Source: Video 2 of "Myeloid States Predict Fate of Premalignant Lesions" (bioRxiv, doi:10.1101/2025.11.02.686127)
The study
The authors give mice the carcinogen 4NQO in drinking water to induce premalignant lesions in the tongue epithelium, image the same lesions repeatedly in living anaesthetised animals for 24 weeks, and ask how myeloid cells relate to lesion fate (progressing, stable or regressing).

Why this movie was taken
It is a short time-lapse of myeloid cells inside one lesion, labelled "Regressing Lesion" in the frames; a companion movie shows a progressing lesion. Intravital two-photon microscopy of the ventral tongue of a LysM-Cre; mT/mG mouse. Green: membrane GFP, myeloid cells. Red: membrane TdTomato, other cells (tissue architecture). Cyan: second harmonic signal, collagen. Single panel. Total time 10 min. The methods give time-lapse stacks of 49 optical sections, 1.5 µm apart; the interval is printed as 19.4 stacks per second, probably meant as 19.4 s per stack, and the file repeats frames (62, about 32 distinct). Whether the view is a slice or projection, the treatment week and the scale are not stated.

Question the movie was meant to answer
How are the myeloid cells arranged in this lesion, and what do their shapes and positions do over minutes?

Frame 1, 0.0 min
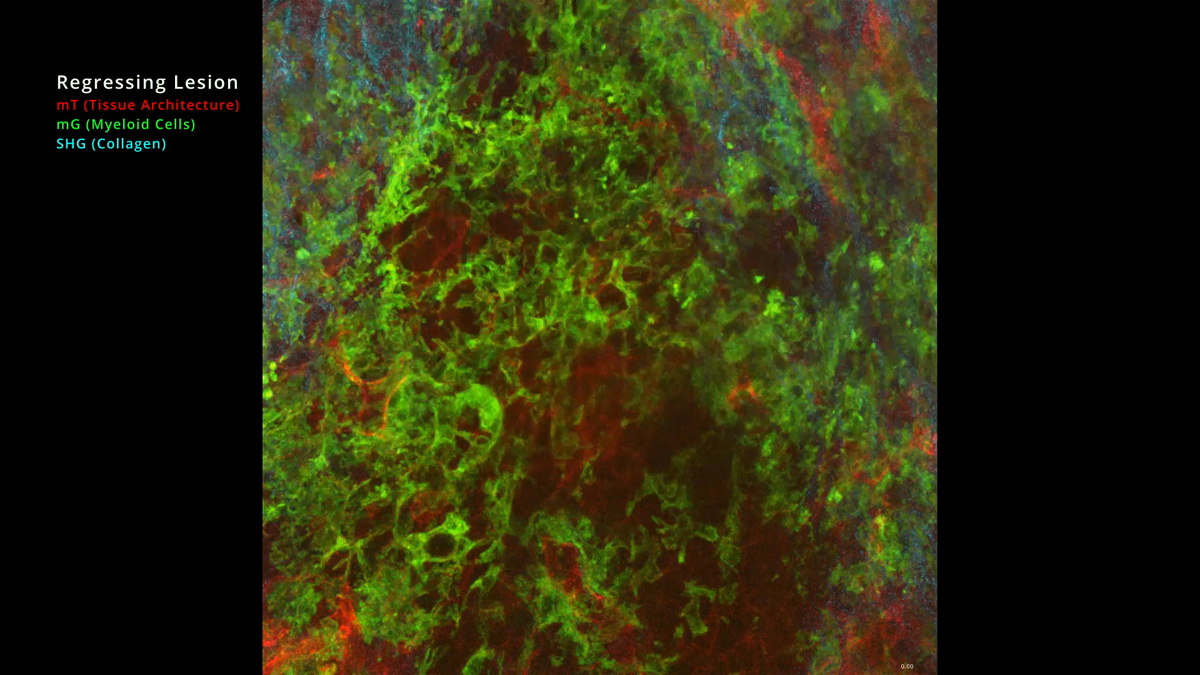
Myeloid cells pervade this premalignant tongue lesion as a dense, branched network among TdTomato-positive host cells. The carcinogen 4NQO damages epithelial DNA, and altered keratinocytes can form lesions that recruit or retain macrophages, monocytes and neutrophils. These cells survey tissue with protrusions, engulf debris and signal to epithelium and stroma, so they could help restrain or support a lesion. LysM-Cre permanently switches them from membrane TdTomato to membrane GFP; GFP therefore marks lineage and outline, not activation, and does not separate the subtypes.

At this moment most GFP cells are irregular and interlaced, with processes so intermingled that single cells are hard to separate. They surround dim TdTomato islands, probably epithelial nests, and form rings and a thick crescent around small gaps. One large central-to-lower territory holds far fewer of them. The branching suggests macrophages or dendritic-like cells, while the scattered compact, rounded cells near the margins could be monocytes or neutrophils. Collagen is concentrated along the flanks, where brighter TdTomato strands may be vessels or muscle.

The time-lapse asks whether this network is resident and probing locally or migrating through. "Regressing" is the authors' longer-term classification; ten minutes can show cell behaviour, not regression itself.

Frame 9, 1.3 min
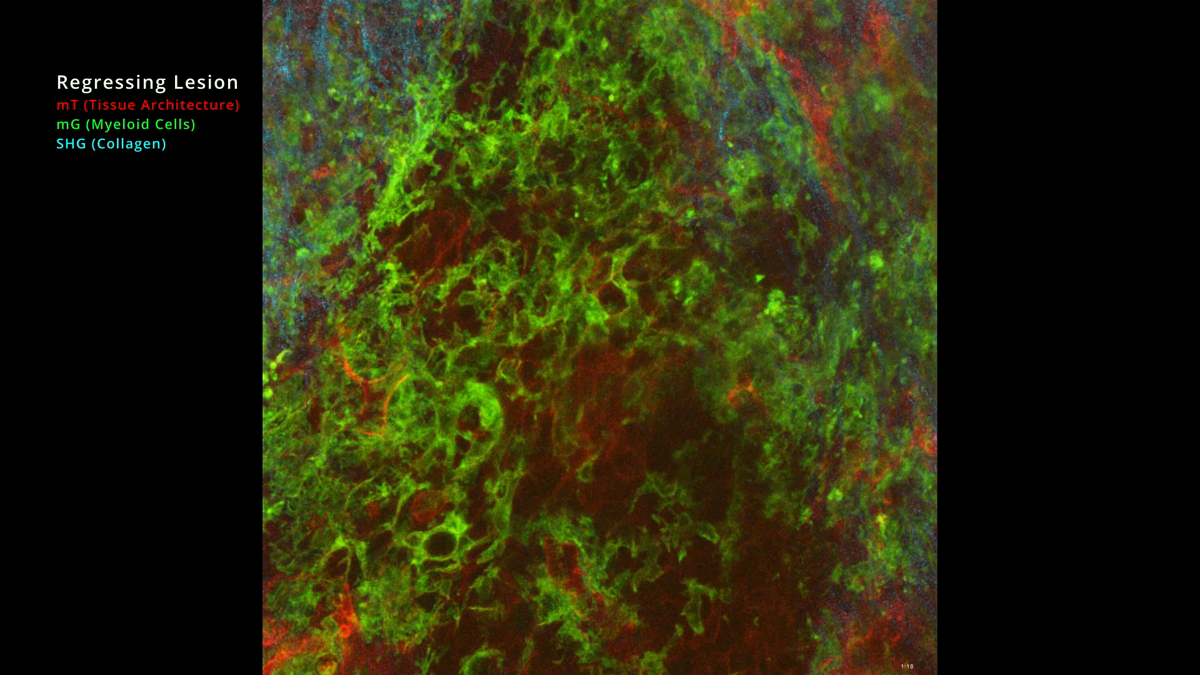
The myeloid network stays in place over this first 78 seconds, which fits resident, anchored cells better than a population streaming through. The thick-walled ring of GFP cells, the dense band along the collagen-rich flank and the sparse central territory all persist, and I see no cell clearly crossing the lesion.

Fine outlines change little for about a minute and then shift across the whole network at the last step, just before 1:18. The collagen signal falls by about a tenth at that moment, so a small change in depth probably explains most of it. The crescent keeps both its open pocket and the limb trailing below it.

One branched GFP cell at the edge of the sparse territory begins to lose definition along one limb, which could be the start of a retraction. In the epidermis, Langerhans cells likewise stay put and screen their surroundings by moving their dendrites (PMC2583051). Probing is therefore plausible but not yet shown, and no engulfment is visible.

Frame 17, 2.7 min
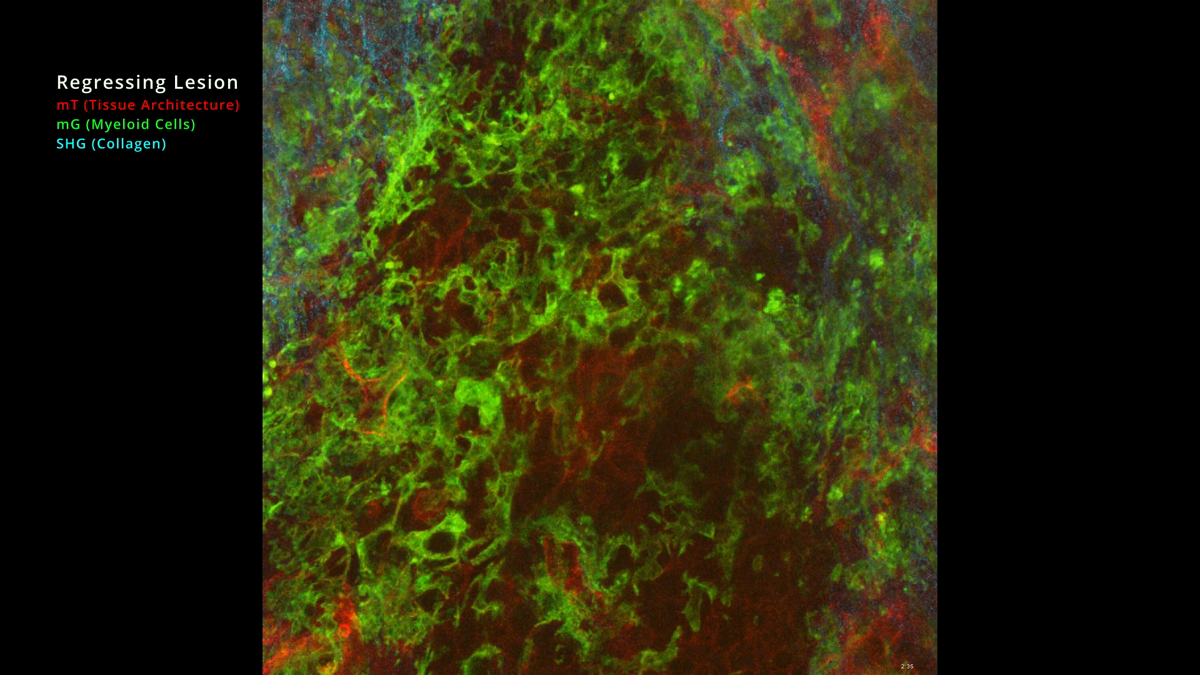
Myeloid cells remodel their edges within a network that still holds its position, which strengthens the case for resident cells reshaping locally. The branched GFP cell at the edge of the sparse territory draws in one limb steadily until it has almost gone by 2:35, while its body stays put. In the middle of the network, GFP processes meet across a narrow cleft beside a dim TdTomato island and pinch off a small dark loop by 2:16. The crescent thickens into a blunter, squarer arch, but its pocket stays open and its limb stays attached, so it spreads rather than contracts. The nearby ring narrows its opening by only about a tenth.

Actin-driven retraction and spreading of processes probably underlies this. Some depth shift contributes, because the whole network changes most at the first step, to 1:37, as the collagen signal dims further; the steady curved TdTomato strands argue only against a sideways shift. A bright, compact GFP body in the upper network brightens in place from 1:37 instead of arriving from elsewhere, so it may have entered the optical plane. No cell body visibly enters the sparse territory.

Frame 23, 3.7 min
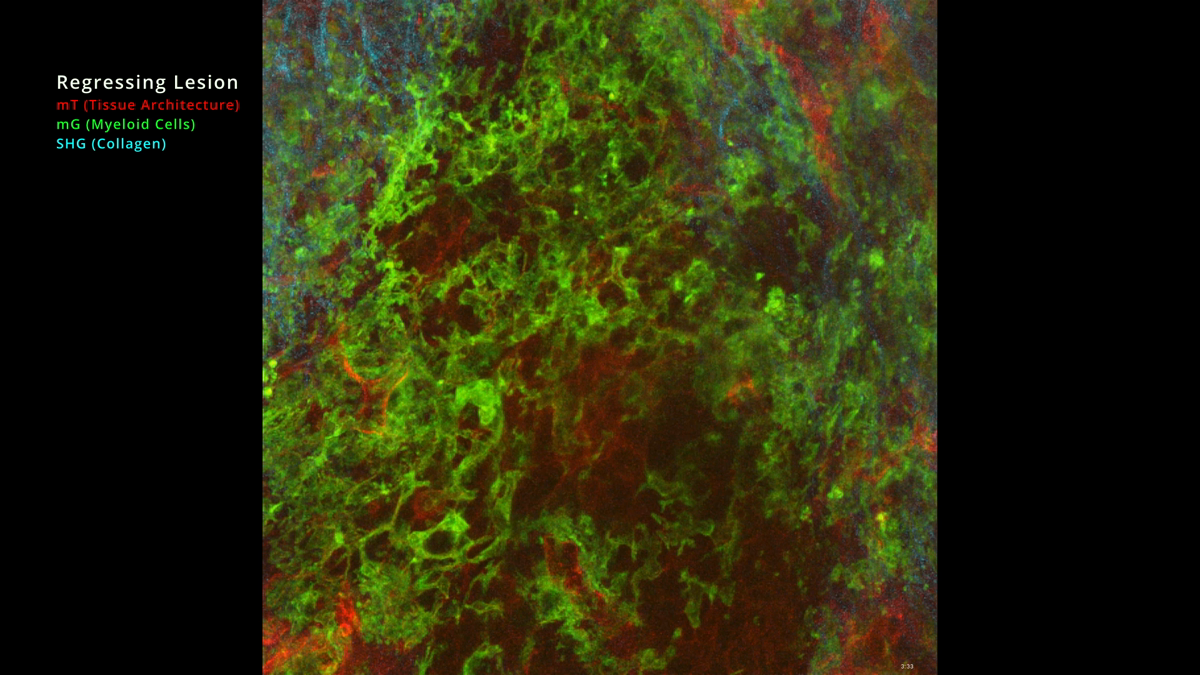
The myeloid network holds its ground for another minute: the thick-walled ring, the dense GFP band along the collagen-rich flank and the sparse central territory are all still in place, and no cell visibly crosses the lesion. The arch keeps its open pocket and trailing limb throughout, so these cells are neither migrating en masse nor rounding up.

Outlines change by similar small amounts at each step, with a somewhat larger shift at the last, to 3:33. At that step the bright compact body in the upper network dims, the small loop beside the dim TdTomato island softens, and bright TdTomato strands along the far flank cover about a fifth more area while the collagen signal rises. Because myeloid cells, other cells and matrix change together, a small shift in depth, probably from breathing or tongue movement, is the likelier cause.

Two slower changes fit real remodelling better. The limb withdrawn by the branched cell at the edge of the sparse territory has not regrown, and an isolated GFP cell near that territory's lower edge begins to draw in its free end.

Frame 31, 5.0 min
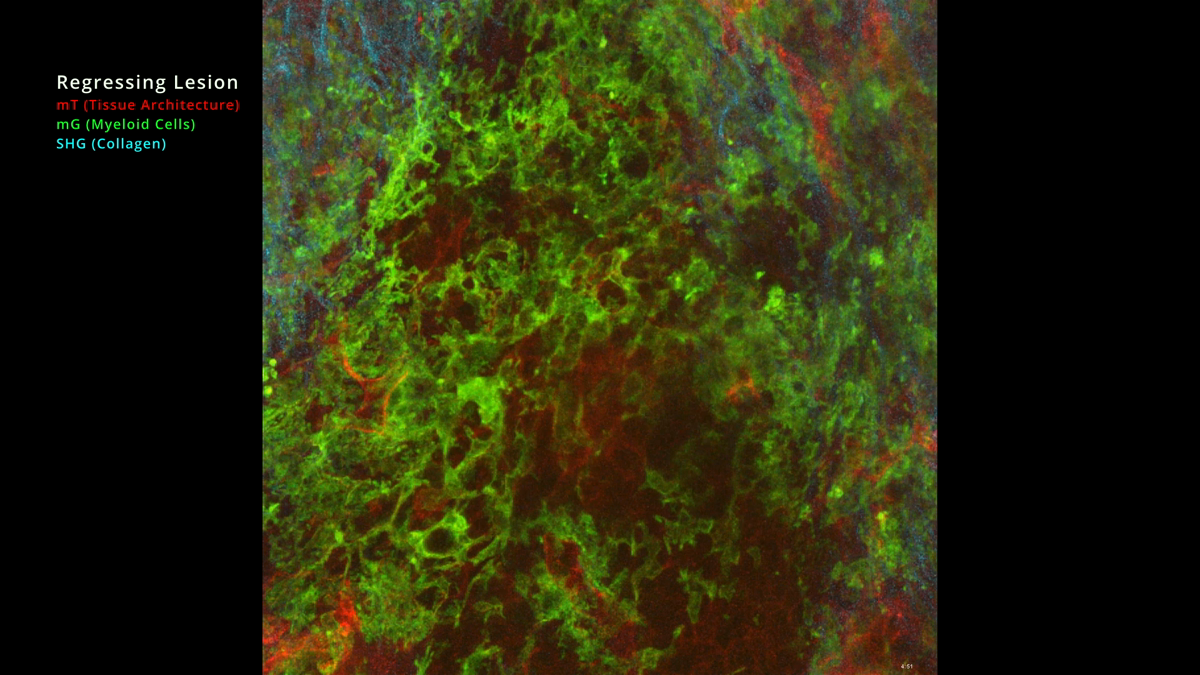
The myeloid cells keep their places but redraw fine processes around small spaces, again as a resident network would. In the dense band along the collagen-rich flank, a dark pocket that was open on one side gains a complete GFP rim by about 4:12 and becomes a small closed loop. The loop beside the dim TdTomato island sharpens again over the same period. Below the arch, whose limb stays attached, GFP strands outline several rounded gaps. The isolated cell near the lower edge of the sparse territory keeps shortening its free end.

Depth explains part of this, because collagen signal climbs back almost to its starting level by 3:53. The loops remain clear after that, and the limb lost earlier by the branched border cell does not return with the focus, so that retraction was probably real. Actin-driven processes may be extending and meeting around neighbouring cells or matrix.

Closed loops can resemble phagocytic cups, but I see no TdTomato-positive material being drawn in, so engulfment remains unshown. No cell body visibly enters the sparse territory.

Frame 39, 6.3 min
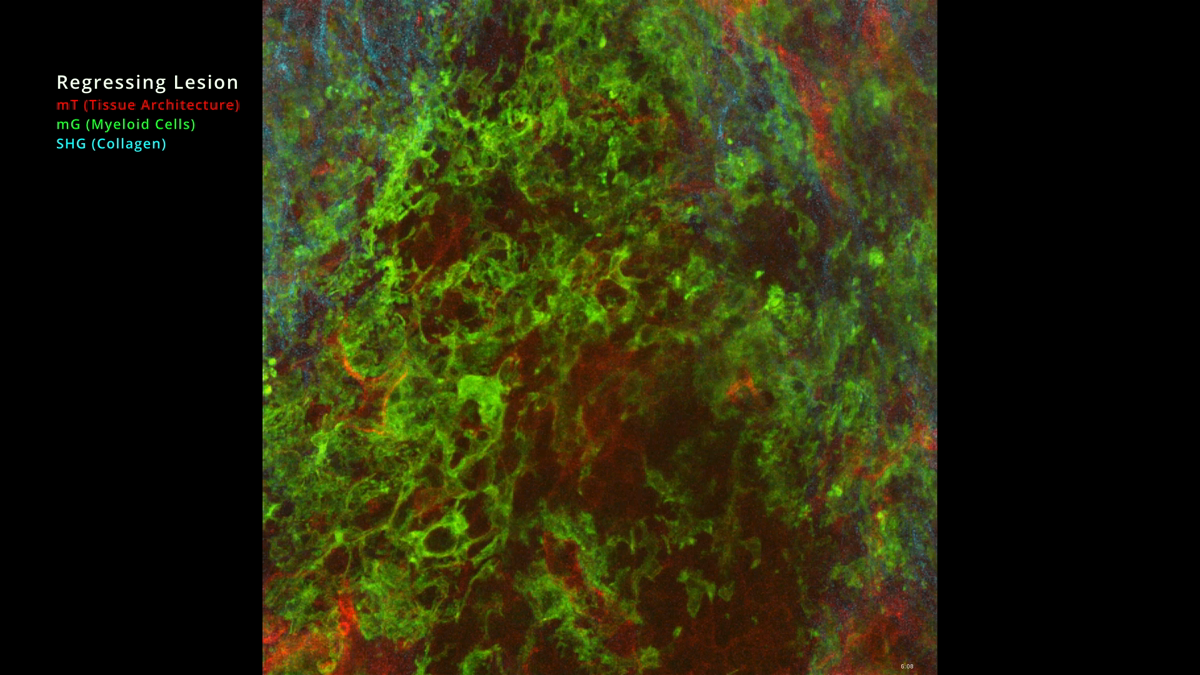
Myeloid cells take one small loop apart and keep another while the network stays anchored, so some of these contacts are transient and others last. The loop beside the dim TdTomato island begins to open at about 5:49, and by 6:08 its GFP processes spread into an irregular arch along the island's edge. The loop in the collagen-flank band keeps its rim and its opening. At the upper edge of the sparse territory, GFP membrane meanwhile bends into a crescent around a rounded body from about 5:10.

Two cells beside the sparse territory also change shape. The isolated cell draws its free end in further, and the branched border cell puts out a thin process on the side away from its lost limb. Collagen and TdTomato tissue are nearly steady, which favours local extension and retraction over a depth shift.

Probably these cells are sampling the surfaces of neighbouring cells. The opened loop does not support the phagocytic-cup idea: I see no TdTomato-positive cargo left inside a GFP cell. The arch and the thick-walled ring persist, and no cell body visibly enters the sparse territory.

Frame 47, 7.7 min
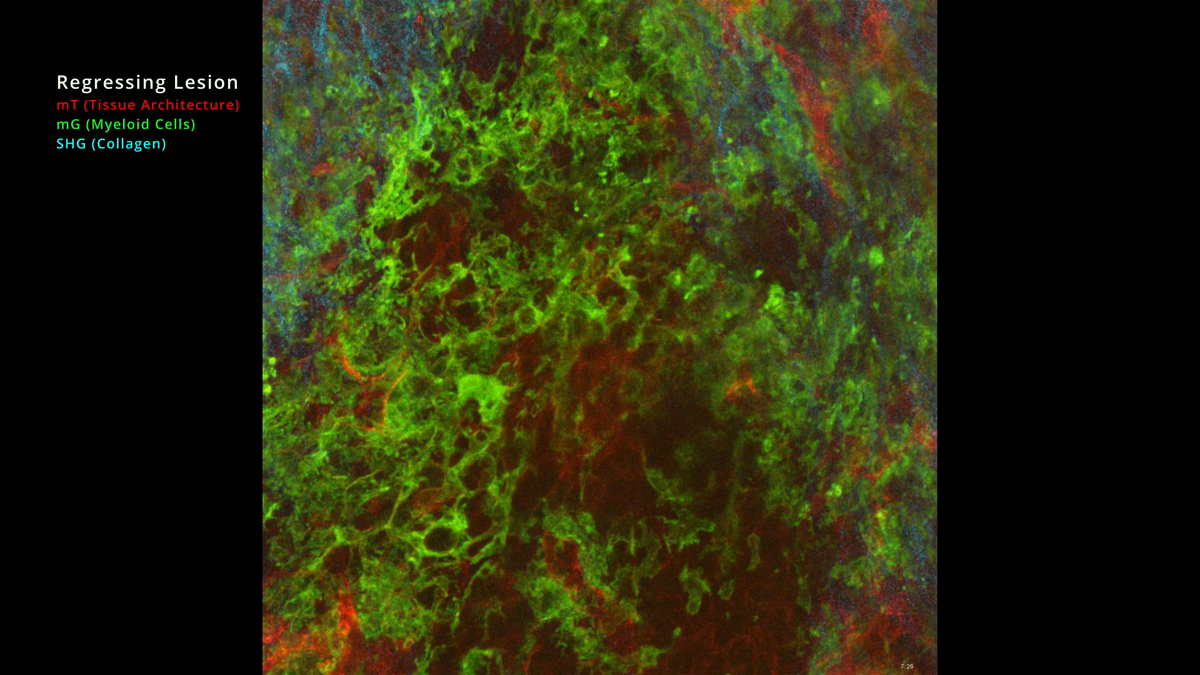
The myeloid network stays anchored while its cells keep redrawing their contacts, and tissue-wide change is at its lowest here, so these local changes are unlikely to come from depth alone. At the upper edge of the sparse territory, the GFP crescent closes into a complete round ring by about 7:07 and brightens. It could be one rounded GFP cell or processes wrapping a neighbour. Within the arch, a small dark hole opens from about 6:28, possibly a vacuole or a gap between bunched cells.

The isolated cell gathers in its side arm and free end, and its long axis is now about a quarter shorter than at the start. The branched border cell lengthens its new process, and inside the sparse territory another thin GFP process grows toward the network below. A process beside the arch shortens over the same period. Loss at one site and gain at another fit local retraction and extension, probably driven by actin.

The arch and thick-walled ring persist, arguing for stable cell bodies with labile edges. No engulfment is visible, and processes, not cell bodies, reach into the sparse territory.

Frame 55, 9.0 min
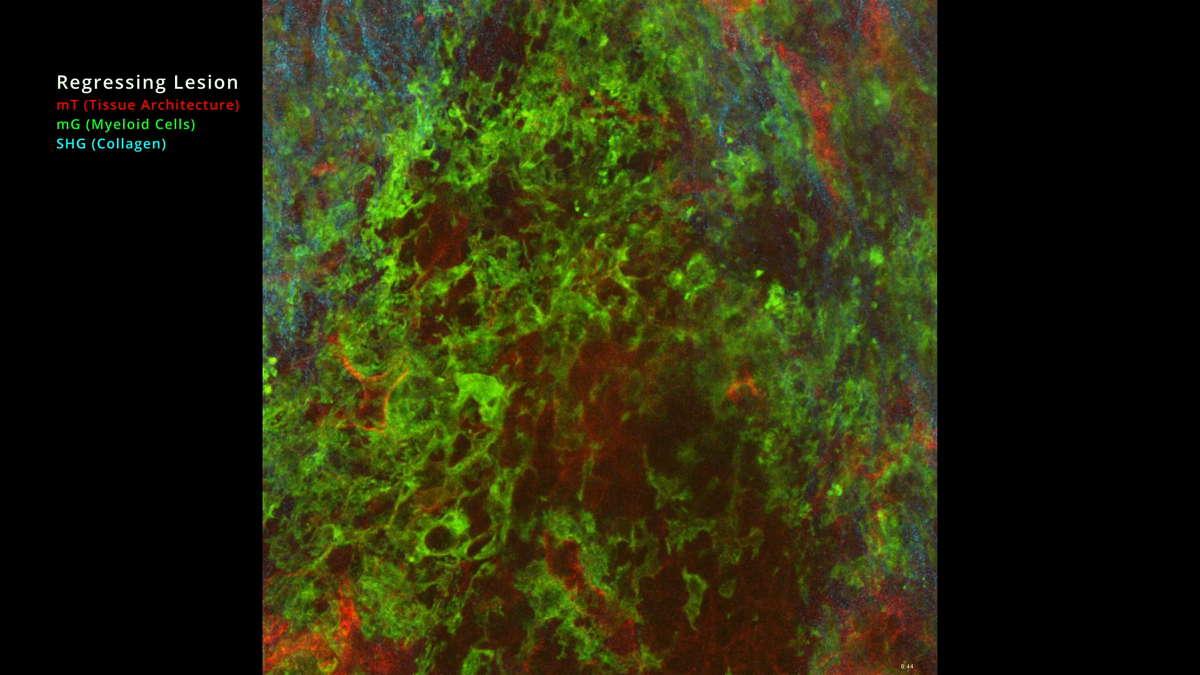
Myeloid cells stay anchored and keep remodelling their edges, and the isolated cell now shows this most clearly. Near the lower edge of the sparse territory, it reverses its earlier shortening: one end stays put while the free end pushes out a tapered tail from about 8:05. By 8:44 it is roughly a sixth longer and narrower too, yet its outlined area is unchanged. That combination fits actin-driven reshaping better than a change in depth. The thin GFP process inside the sparse territory reaches further toward the network below and gains a small bulb at its tip. The arch grows a pointed corner and keeps its small hole.

The plane does wander here: collagen signal and faint GFP outlines in the sparse territory dip at about 7:45 and recover by 8:44. The isolated cell keeps lengthening through both the dip and the recovery, and the new round ring of GFP membrane persists as well.

The thick-walled ring keeps its opening at nearly the same size, so nothing suggests closure around a target, and no TdTomato cargo is visible inside it. No cell body visibly advances into the sparse territory.

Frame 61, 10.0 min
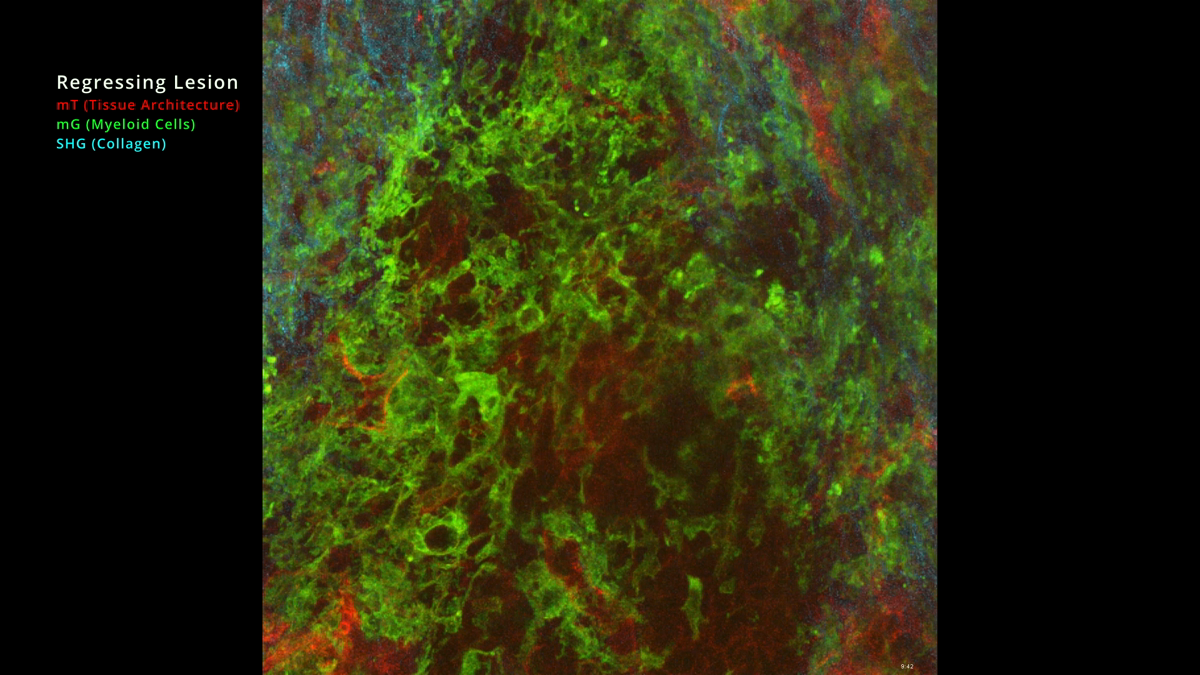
Most myeloid cells end the movie as they began, anchored in place with restless edges, but the isolated one starts to shift. Near the lower edge of the sparse territory it stretches into a narrow column, about a tenth longer and a fifth thinner by 9:42. Its free end advances and its opposite end now follows, carrying its centre about a sixth of a cell length in a minute. This looks like the start of crawling, although one minute is too short to be sure.

Above the arch, the round ring of GFP membrane persists and brightens slightly. The hole inside the arch widens and becomes rounder, and a slender process beside the arch curls back by about 9:03. Local remodelling, probably actin-driven, could explain these changes, though slight depth differences may still contribute.

The thick-walled ring keeps its gap open at its starting size, which weighs against closure around a target.

Over ten minutes, the cells resemble a resident, probing network around epithelial-looking islands. Thin processes reach into the sparse territory, but I see no invasion by cell bodies and no engulfment. How this contributes to regression cannot be judged here.

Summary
LysM-lineage myeloid cells form a dense, branched network around dim TdTomato islands, probably epithelial nests, between collagen-rich flanks. In the epidermis, Langerhans cells hold still and screen their surroundings by moving their dendrites (PMC2583051). Most cells here behave similarly: the network stays in place for the whole movie (clock 0:00 to 9:42), while its edges change.

The crescent-shaped GFP structure thickens into a blunt arch by 2:35 and later gains pointed corners and a small hole (from about 6:28), but its pocket and trailing limb never close or detach. One loop beside a TdTomato island closes by 2:16 and opens from 5:49; another, in the collagen-flank band, gains a full rim by 4:12 and lasts to the end. A new round ring of GFP membrane forms between about 5:10 and 7:07 and persists. A thick-walled ring lower in the network keeps its opening within about a tenth of its starting area. An isolated cell shortens by about a quarter until 7:26, lengthens again and begins to shift in the last minute.

Tissue-wide changes around 1:18 to 1:37, 3:14 to 3:53 and 7:45 to 8:44 probably reflect small depth shifts. I saw no engulfment, mass migration or advance of cell bodies into the sparse territory, and regression is too slow to see here.

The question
Partly answered. The arrangement is clear: myeloid cells pervade the lesion as an interlaced, confluent network that surrounds islands and gaps and packs densely along one collagen-rich flank, but is thin in one central-to-lower territory. Frames from 0:00 to 9:42 all show this layout.

Over minutes, positions are largely stable and shapes are labile. The best evidence is the isolated cell, whose long axis grows by about 30% from 7:26 to 9:42 while its outlined area hardly changes, and a branched border cell that loses one limb by about 2:35 and extends a process on another side after 5:30. In the companion progressing lesion, rounded GFP cells in the collagen-rich stroma rearrange within minutes, while branched cells within the epithelium mostly stay put. The contrast could reflect cell type and compartment as much as lesion fate, and there is one movie of each. What these cells do to the lesion cannot be seen.

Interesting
1. Few myeloid cell bodies occupy the sparse territory, where faint TdTomato outlines look epithelial, and GFP coverage there stays near 7 to 8% for ten minutes, yet thin processes extend into it. A basement membrane or missing chemoattractant could exclude the bodies, or the optical plane may simply lie in epithelium there. LysM-Cre also marks some epithelial cells, at least in lung (PMC5705560), so a few GFP outlines may not be myeloid. Laminin, keratin and CD45 staining with full z-stacks, then imaging over days, would test this.

2. GFP membrane keeps a thick ring around one dark gap throughout, and a second round ring appears mid-movie. Cells could be wrapping a vessel, duct or unlabelled dying cell, and the second ring may be one rounded GFP cell. I am confident both rings persist and unsure of their contents; the constant gap in the first argues against rapid engulfment. Intravenous dextran, an apoptosis reporter and three-dimensional reconstruction would distinguish these.

3. A few rounded GFP cells at the edge beside the collagen-rich flank stay compact and nearly stationary, unlike the branched network and unlike the mobile rounded cells of the companion movie. They might be arrested neutrophils or monocytes, perhaps in a vessel, or rounded macrophages. Confidence in their identity is low. Ly6G, CCR2 and F4/80 labelling with a vascular dye would help.

